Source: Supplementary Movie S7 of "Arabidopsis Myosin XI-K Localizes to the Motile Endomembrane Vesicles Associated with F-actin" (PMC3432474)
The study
The authors use fluorescent protein-tagged myosin XI-K, compartment markers and myosin knockout plants to ask where this actin-based motor is found in Arabidopsis cells and which cargoes it may carry. They image leaf midvein epidermis, root epidermis and root hairs, which elongate by polarized growth at the tip.

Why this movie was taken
It shows one growing root hair of an Arabidopsis triple knockout (xi-k xi-1 xi-2, called 3KO) that lacks three highly expressed myosins XI. The plant stably expresses SCAMP2-YFP (shown in green), a marker of secretory (post-Golgi) vesicles; the structures resolved by confocal microscopy are taken to be vesicle clusters. F-actin and myosin are not labelled. A separate movie shows the same marker in a growing root hair of the control, Columbia-0. Single panel, confocal laser scanning microscope (63x, 1.4 NA objective), 20 frames. Frame interval, total duration and scale are not given.

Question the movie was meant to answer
How are SCAMP2-labelled vesicles distributed, and how do they move, if at all, in a growing root hair lacking these three myosins?

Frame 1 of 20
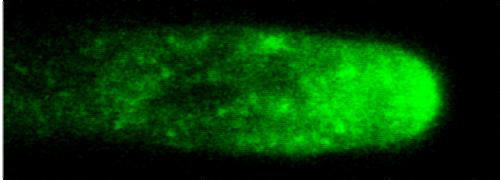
A root hair is a single epidermal cell that elongates only at its tip, where secretory vesicles fuse with the plasma membrane and deliver new membrane and wall material. In normal hairs, Golgi stacks and trans-Golgi compartments in the shank supply these vesicles. Myosins XI walking on longitudinal actin bundles drive streaming that carries organelles along the shank, while finer actin near the apex is thought to help hold and focus the vesicle pool. This hair lacks XI-K, XI-1 and XI-2, so the movie tests whether post-Golgi vesicles still gather at the tip, and still move, without the three motors. Other myosins XI, actin turnover and diffusion remain as possible means.

At this moment the cell is still clearly polarized. SCAMP2-YFP fills the apical dome, is most concentrated at the very tip, and declines toward the shank, so tip accumulation does not strictly require these three motors. Individual vesicles are too small to resolve, so the apical haze is probably a dense vesicle pool. The discrete bright bodies behind it and along the shank edges are presumably vesicle clusters or trans-Golgi compartments. Darker shank regions exclude the marker and may be vacuole or other organelles. One frame cannot reveal movement.

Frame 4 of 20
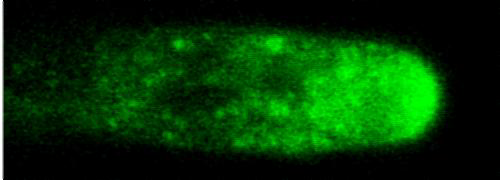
Vesicle clusters in this mutant hair mostly stay put and fluctuate locally, with no clear streaming along the shank. The large SCAMP2-labelled cluster at the shank cortex keeps its position through all four frames, as does one inside the subapical pool. Its neighbour on the opposite flank of the pool stays in place too and dims only slightly, as the whole hair does. Farther back, a loose patch at the cortex gives way to a compact body, by coalescence, short-range movement or entry into focus. This pattern fits confined motion, as expected if XI-K, XI-1 and XI-2 supply most of the long-range transport, but four frames are too few to separate confinement from a slow drift, and fast movers could be missed because the frame interval is unknown.

The apical pool remains densest at the very tip. Since freely diffusing vesicles would spread out, something probably still retains or resupplies them, perhaps apical actin, remaining myosins or local membrane recycling. The tip has not measurably advanced, so growth cannot be judged yet.

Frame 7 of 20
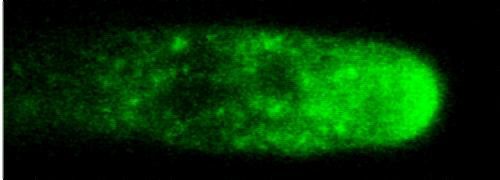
The mutant hair's post-Golgi clusters change their internal organization faster than they change place. The large cluster at the shank cortex loosens over these frames from a compact body into a dimmer, patchy group at the same site. The vesicles or trans-Golgi membranes in it are probably separating by short movements, though a slight focal shift could contribute. The compact body farther back and the one inside the subapical pool persist where they were. The cluster beside the smaller marker-poor region, just behind the pool, slips away from the tip by a little under a tenth of a hair width, too slowly for streaming but more than jitter about a fixed point. Along the border of the larger marker-poor domain deeper in the shank, several small bodies form a loose row.

The smaller marker-poor region keeps its site but becomes darker and better defined, as if an organelle such as a vacuole lobe excludes vesicles there more completely or lies better in the focal plane. Without streaming to stir the cytoplasm, such a domain could be long-lived. SCAMP2 remains densest in a cap against the apical membrane, so retention or local recycling still balances loss. Tip advance remains too small to measure.

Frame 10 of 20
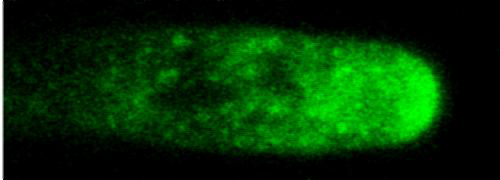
The mutant hair's shank cytoplasm is slowly rearranging, but its post-Golgi clusters still do not stream. The large cortical cluster spreads further along the same stretch of cortex and resolves into two condensations by frame 9, while the compact body behind it holds position and dims slightly. Deeper in the shank, the small bodies that lined the border of the larger marker-poor domain close up into one elongated cluster by frame 9, which is still there at frame 10. Because its likely parts were already at that site, it probably assembled locally over short distances, although drift into focus could add to it.

That marker-poor domain changes shape, becoming narrower and more elongated along the hair as labelled cytoplasm occupies part of its former flank. It is probably a deformable vacuole lobe, so the cytoplasm is not frozen, though a focal shift could contribute. The smaller marker-poor region just behind the subapical pool largely persists.

The apical SCAMP2 cap also persists without visible cluster runs feeding it, consistent with local retention or recycling, or with supply by vesicles too small to resolve. Tip advance remains unmeasurable.

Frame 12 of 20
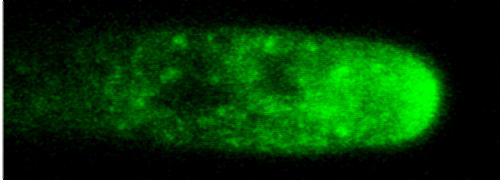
The mutant hair's large cortical cluster is splitting up rather than re-forming. One part sharpens into a compact body at the original site by frame 12, while the second condensation on its shankward side dims but remains visible. The cluster's total excess signal stays well below its starting level, so the membranes that left it have not visibly returned. The compact part could be a persistent trans-Golgi compartment with vesicles dispersing from it, although membranes leaving the focal plane could look similar.

The compact body farther back, the elongated cluster deeper in the shank and the two bodies on either side of the subapical pool stay close to where they were. A faint extra body is also visible nearer the cap. Small spots along the cortex look clearer at frame 12, but the whole hair brightens in that frame, so they need not be new arrivals. The marker-poor domains also persist, so little bulk flow is stirring this cytoplasm.

SCAMP2 still caps the apical membrane, and the tip has not measurably advanced. Vesicle accumulation at the tip continues without visible cluster delivery.

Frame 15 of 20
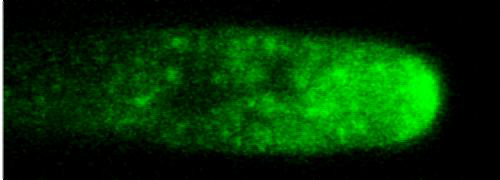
The mutant hair's post-Golgi clusters keep rearranging with only slow displacement. The large cortical cluster is now clearly two bodies on the same stretch of cortex, one fixed at the original site and one on its shankward side, about a fifth of a hair width apart. This continues the earlier splitting, perhaps as membranes leave a persistent trans-Golgi compartment, although focal movement could also contribute.

Within the subapical pool, the body on one side edges slightly away from the apex. The one on the other flank stays in place and dims a little, with a fainter neighbour beside it in frames 14-15 that had also been visible around frames 10-11. There is no run to the tip. Deeper in the shank, the elongated cluster bordering the larger marker-poor domain rounds up. A second cluster, on the domain's shankward side, brightens and elongates by frame 15; its centre barely shifts in these frames, so the shape alone does not show transport along actin.

The larger marker-poor domain fills in partly by frame 15, and its shankward border moves tipward, consistent with slow deformation or labelled cytoplasm encroaching on it. SCAMP2 still caps the apex, so tip accumulation persists without visible cluster delivery. Tip advance remains too small to measure.

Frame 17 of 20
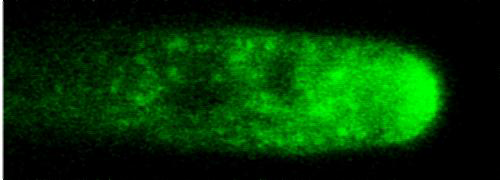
The mutant hair's post-Golgi clusters still change shape while creeping only slightly. The deep shank cluster that had elongated at frame 15 is rounder at frame 16, then loosens at frame 17 with labelled material still extending along the border of the larger marker-poor domain. Its centre stays at the same site, so this is local rearrangement or a focal change rather than a run. The two parts of the large cortical cluster stay separated along the same stretch of cortex, and a small body bordering the larger marker-poor domain holds its place. In the subapical pool, one body continues to slip slowly away from the apex while the body on the opposite flank does not move.

The larger domain remains marker-poor, but its signal stays higher than before frame 15 and its shankward border stays nearer the tip, so the encroachment persists. The smaller one behind the subapical pool gains a sharper tipward edge and stretches slightly toward the hair's axis, consistent with a slowly deforming vacuole lobe.

The SCAMP2 cap keeps the same depth behind the apex. It looks fuller only because the whole hair brightens from frame 16, so this is not evidence of vesicle accumulation. No clusters visibly feed it, and the tip has not measurably advanced.

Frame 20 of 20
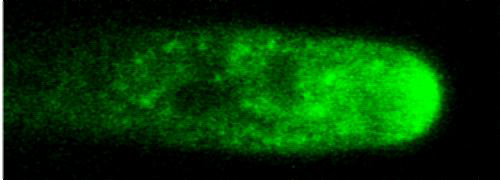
The mutant hair ends the movie with its tip vesicle pool intact, and slow creep is the largest cluster movement seen. One body in the subapical pool slips farther from the apex through frames 18-20, extending the retreat of the preceding frames to about a fifth of a hair width. This gradual, one-way displacement could be slow cytoplasmic flow, weak residual transport or displacement by neighbouring organelles; it is not a fast run. The body on the opposite flank keeps its place and blurs into the pool at frame 20, by dispersal or loss of focus. The small condensation nearer the cap, already present in earlier frames, brightens again at the same spot.

In the shank, the cluster behind the larger marker-poor domain brightens and elongates again, a few hundredths of a hair width nearer the tip. The other deep cluster, on the domain's flank, disperses or leaves focus. The domain itself ends as a smaller oval, with its shankward border displaced tipward, as a deforming vacuole lobe might.

The SCAMP2 cap still stands out from the pool. The tip edge lies about a hundredth of a hair width beyond its starting position, too little to separate from brightness or focal change. Apical enrichment therefore persists without visible cluster delivery. Retention, recycling or unresolved vesicle delivery could maintain it, but the unknown frame interval leaves both fast transport and slow growth untested.

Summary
A root hair grows by fusing secretory vesicles at its apex. Normally, myosins XI drive streaming along shank actin, while apical actin is thought to help focus the vesicles. In this hair, which lacks XI-K, XI-1 and XI-2, SCAMP2-YFP capped the apex in every frame from 1 to 20, above a subapical pool that fades toward the shank. Behind it, clusters changed shape and at most crept. The large cortical cluster loosened by frames 7-10 and then split into two bodies that stayed apart through frame 20. One deep cluster assembled by frame 9 from small bodies already lining a marker-poor domain and was lost by frames 19-20; another, farther from the tip, elongated at frame 15 and again by frame 20. Several bodies drifted slowly: one in the subapical pool and one just behind it moved about a fifth of a hair width away from the tip, while the deep cluster farthest from the tip moved about a tenth of a hair width toward it. Others, at the cortex and in the pool, stayed in place. Two marker-poor domains, probably vacuole lobes, deformed slowly, and the larger one shrank from its shankward side after frame 14. The hair therefore kept its vesicle polarity without visible streaming, probably through retention, recycling or unresolved delivery. Its tip advanced by no more than about a hundredth of a hair width, within the uncertainty from brightness and focus. Times are frame numbers because the interval is unknown.

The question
The movie answers this partly. It answers distribution clearly for this hair: SCAMP2-labelled membranes concentrate in an apical cap and subapical pool, with scattered clusters in the shank (frames 1, 7, 12, 15 and 20). It answers movement less completely. Resolved clusters rearrange locally or creep, the fastest sustained drift being about one to two hundredths of a hair width per frame (subapical body, frames 7-20). In the Columbia-0 movie the apical cap is also present, but the shank is restless: one cluster covers about two-thirds of a hair width in four frames (11-15), some ten times faster per frame, and most bright bodies change place from one frame to the next. The contrast fits loss of motor-driven transport in the mutant, but it rests on one hair per genotype and on frame intervals that are not given and may differ. Movement faster than the sampling, and movement of single vesicles, could be missed. Neither tip advances clearly, so growth rate cannot be judged here. Other work agrees that the tip pool can survive motor loss: in xik single mutants, RabA4b vesicles still accumulate normally at the tip although hairs elongate more slowly [PMC3792037].

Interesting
1. Cluster drift is directional and differs by place: rearward in and just behind the subapical pool, tipward deeper in the shank, and absent for several cortical bodies (frames 7-20). It could be residual transport by other myosins, slow cytoplasmic flow, or pushing by vacuole lobes. Confidence in the drift is moderate to high, but low in its cause. Tracking at a known interval, with and without latrunculin B, would separate these.

2. The apical cap often looks like a separate crescent against the membrane, distinct from the dimmer subapical pool (clearest at frames 11 and 20). It could combine docked vesicles with plasma-membrane SCAMP2. Confidence in the pattern is moderate, but low in its cause because the signal nears saturation, which also exaggerates changes in cap-to-pool contrast. Unsaturated imaging with a membrane marker, plus photobleaching of the cap, would separate retention from resupply.

3. A marker-poor domain begins about one and a third hair widths behind the apex throughout. The Columbia-0 hair also has a large marker-poor region, probably vacuole, that comes at least as close to the tip by its last frames, so closeness alone does not mark the mutant. What differs is mobility: the Columbia-0 region changes shape and extends within a few frames, while the mutant domains deform slowly. Their identity is uncertain, since a nucleus could also exclude the marker. Tonoplast and nuclear markers in growth-matched hairs would decide.

